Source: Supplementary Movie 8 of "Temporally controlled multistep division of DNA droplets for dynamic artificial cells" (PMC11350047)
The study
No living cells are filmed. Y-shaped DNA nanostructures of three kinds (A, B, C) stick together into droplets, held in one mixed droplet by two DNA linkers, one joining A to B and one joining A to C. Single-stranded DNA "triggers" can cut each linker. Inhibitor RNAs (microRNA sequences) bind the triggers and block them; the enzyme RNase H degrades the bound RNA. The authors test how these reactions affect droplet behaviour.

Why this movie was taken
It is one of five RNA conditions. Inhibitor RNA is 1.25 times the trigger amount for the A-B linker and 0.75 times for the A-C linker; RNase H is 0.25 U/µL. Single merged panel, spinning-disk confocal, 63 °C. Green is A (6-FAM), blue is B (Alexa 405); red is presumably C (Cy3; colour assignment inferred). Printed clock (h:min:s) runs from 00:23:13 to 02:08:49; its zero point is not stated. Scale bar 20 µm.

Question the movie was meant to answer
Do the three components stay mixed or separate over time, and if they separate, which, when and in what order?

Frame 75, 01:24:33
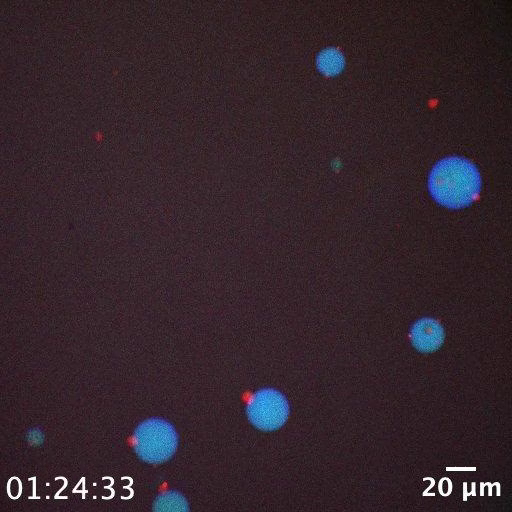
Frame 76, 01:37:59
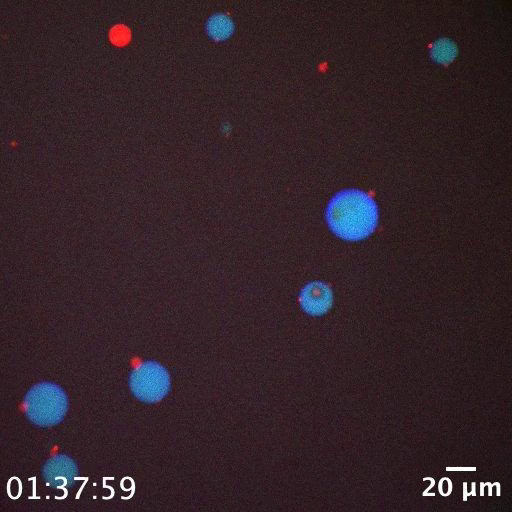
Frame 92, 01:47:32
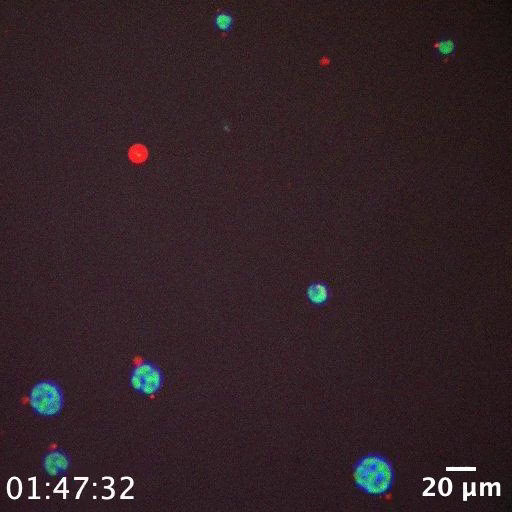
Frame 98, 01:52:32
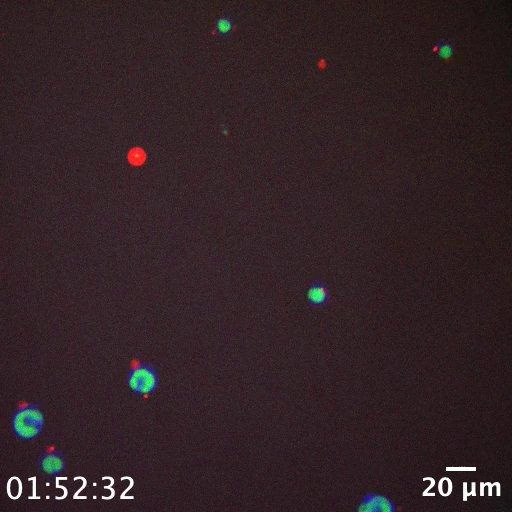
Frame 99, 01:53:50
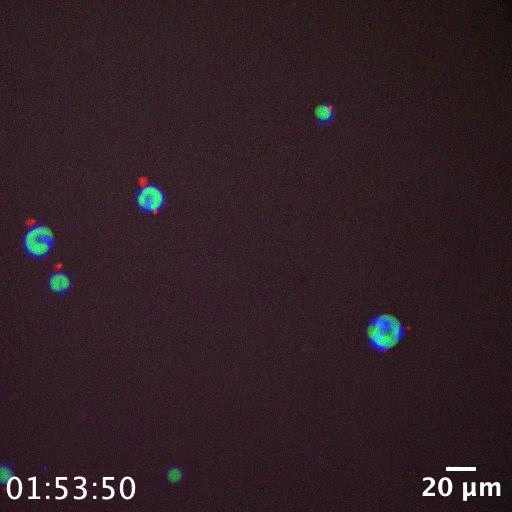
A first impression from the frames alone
When B demixes, A-B bodies of all sizes seem to lose about the same absolute diameter, while a free C sphere hardly shrinks. Seen, rough by-eye estimates from the contact sheets, frames 76-92: the small upper bodies go from about 18 to 10 µm, the right-hand one from 22-23 to 13-14 µm, the central one from 27 to 19 µm, the fused one from 30 to 21 µm and the newcomer from 34 to 25 µm. Each loses about 8-10 µm despite a nearly twofold size range. The C sphere in the same field loses only about 2 µm. The notes record shrinkage of one body, not this size independence. Established: uniform network contraction would remove a constant fraction of diameter, while loss limited at the surface removes a constant thickness. Inference: cutting the A-B linker may start erosion at the surface (strand release or melting at 63 °C) as well as internal sorting. The blurred B rim makes edges uncertain, and a focal shift could contribute, though it should not spare the C sphere so well.

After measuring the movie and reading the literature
DNA droplets shrink around unmixing; cause unresolved
In one movie, six two-part DNA droplets of different sizes shrank by about 8 to 10 µm in apparent width around the time their parts separated, but a single focal plane cannot tell surface dissolution from uniform shrinkage.

The movie shows droplets in which A and B are held by a linker, after most of C has left. The first reader thought that when B separates, all A-B bodies lose the same diameter, from surface erosion, while a free C sphere is spared.

The test that matters most went against identifying a mechanism. Equal absolute loss fits the six bodies better than proportional loss. Yet proportional contraction seen in one fixed plane 7-10 µm above the glass fits as well or slightly better, with one extra parameter. There is no z-stack or no-trigger control, so surface limitation cannot be decided.

The loss itself is present in 6 of 6 bodies. Five starting at 20-32 µm lost 8.5-9.6 µm in apparent diameter between 93 and 112 min; a 38 µm newcomer lost 9.1 µm in a shorter time. Blue-only outlines agree. Rates are not strictly equal: the largest body is fastest, and the fitted size exponent is 0.27-0.56.

Demixing is not the start. Fully mixed bodies already thinned at 0.11-0.15 µm/min. Shrinkage sped up at 83-84 min in one body and about 88 min in another. Two more give 85-92 min, but their onsets lie in gaps in the data. A and B stop overlapping locally at about 102-103 min in four of six bodies and 108 min in two; texture begins to grow near 95-100 min. Finer, unseen demixing could have begun earlier.

C is not spared in general. The free sphere lost 2.3 µm, but an attached C ball fell from 18.8 to 10.7 µm in 38 min. In Movie 6, A-B bodies shrink during demixing and a free C sphere shrinks at about 0.3 µm/min. Movie 5 is not a clean negative: its droplet area falls 29%, then partly recovers.

I lean slightly to surface dissolution (about 45%), because crude A and B totals fall and the authors mention slight dissolution due to the reaction. Bleaching and focus weaken that evidence.

The paper treats dissolution as measurement noise. I viewed Figs 5 and 7, Supplementary Fig 3 and the review-file size panels and found no diameter plot or size law. Exterior degradation of DNA droplets is known (PMC10275875). What remains is a possible early speeding up, clean in two bodies, worth a z-stack but not established.

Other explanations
1. Uniform (proportional) contraction or dissolution, flattened by a fixed focal plane (about 35%). For: RMSE 0.43-0.52 with a plausible plane height of 7-10 µm and 35-45% diameter loss; tiny bodies fade as they shrink. Against: one extra parameter; green half-maximum edges stay sharp where measurable, which was only some frames. It explains the equal losses, not the speeding up of the large centre body.
2. Simple equatorial proportional contraction (about 5%): worst of the three models in 5 of 5 outlines.
3. Diffusion-limited dissolution or ripening (n=-1): worst fit in 7 of 7 outlines, though it may help the vanishing 16 µm body.
4. Lost dim B rim: rejected as the main cause.
5. Bath-wide change such as temperature or monomer release (about 15%): not excluded; C spheres also shrink (Movie 6 free C 19.8->15.8 µm from 31.8 to 45 min, about 0.3 µm/min).
6. Sub-resolution demixing: structure too fine to see could precede the 95-102 min texture, which would remove the apparent lead of shrinkage. Untested.

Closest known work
Nearest: PMC10275875 (opened by keyword). DNA nanostar droplets cut by a restriction enzyme shrink by degradation at the exterior. Same: DNA droplets shrinking from outside. Differs: the building block is cut, no linker, no demixing.
PMC12887606 (opened by keyword): ribozymes dissolve RNA droplets, cleavage starting near the surface; a cut chimeric linker segregates mixed droplets. Differs: no size law seen in the passages.
PMC9400878 (opened by keyword): coacervates whose shrinkage is first order in volume, the contrasting law.
PMC10907372: abstract opening only, not opened.
Left as new: only the possible order, faster apparent shrinkage before visible A/B separation, clean in 2 bodies.

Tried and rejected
Clock scrambling as a cause (rejected). Missed B rim (rejected). My earlier view that Movie 5 shows no shrinkage: withdrawn, A+B area fell from 60,768 to 43,045 px before recovering to 48,471, although rearrangement and thresholding confound area. My earlier claim that A/B separation came at 101-102 min in every body: corrected to 4 of 6 at about 102-103 and 2 of 6 at about 108. Half-maximum profiles crashed twice and worked in only part of the frames (31). Automatic tracking in Movie 6 failed (32). Identity across the 75/76 field shift was assumed from relative positions.

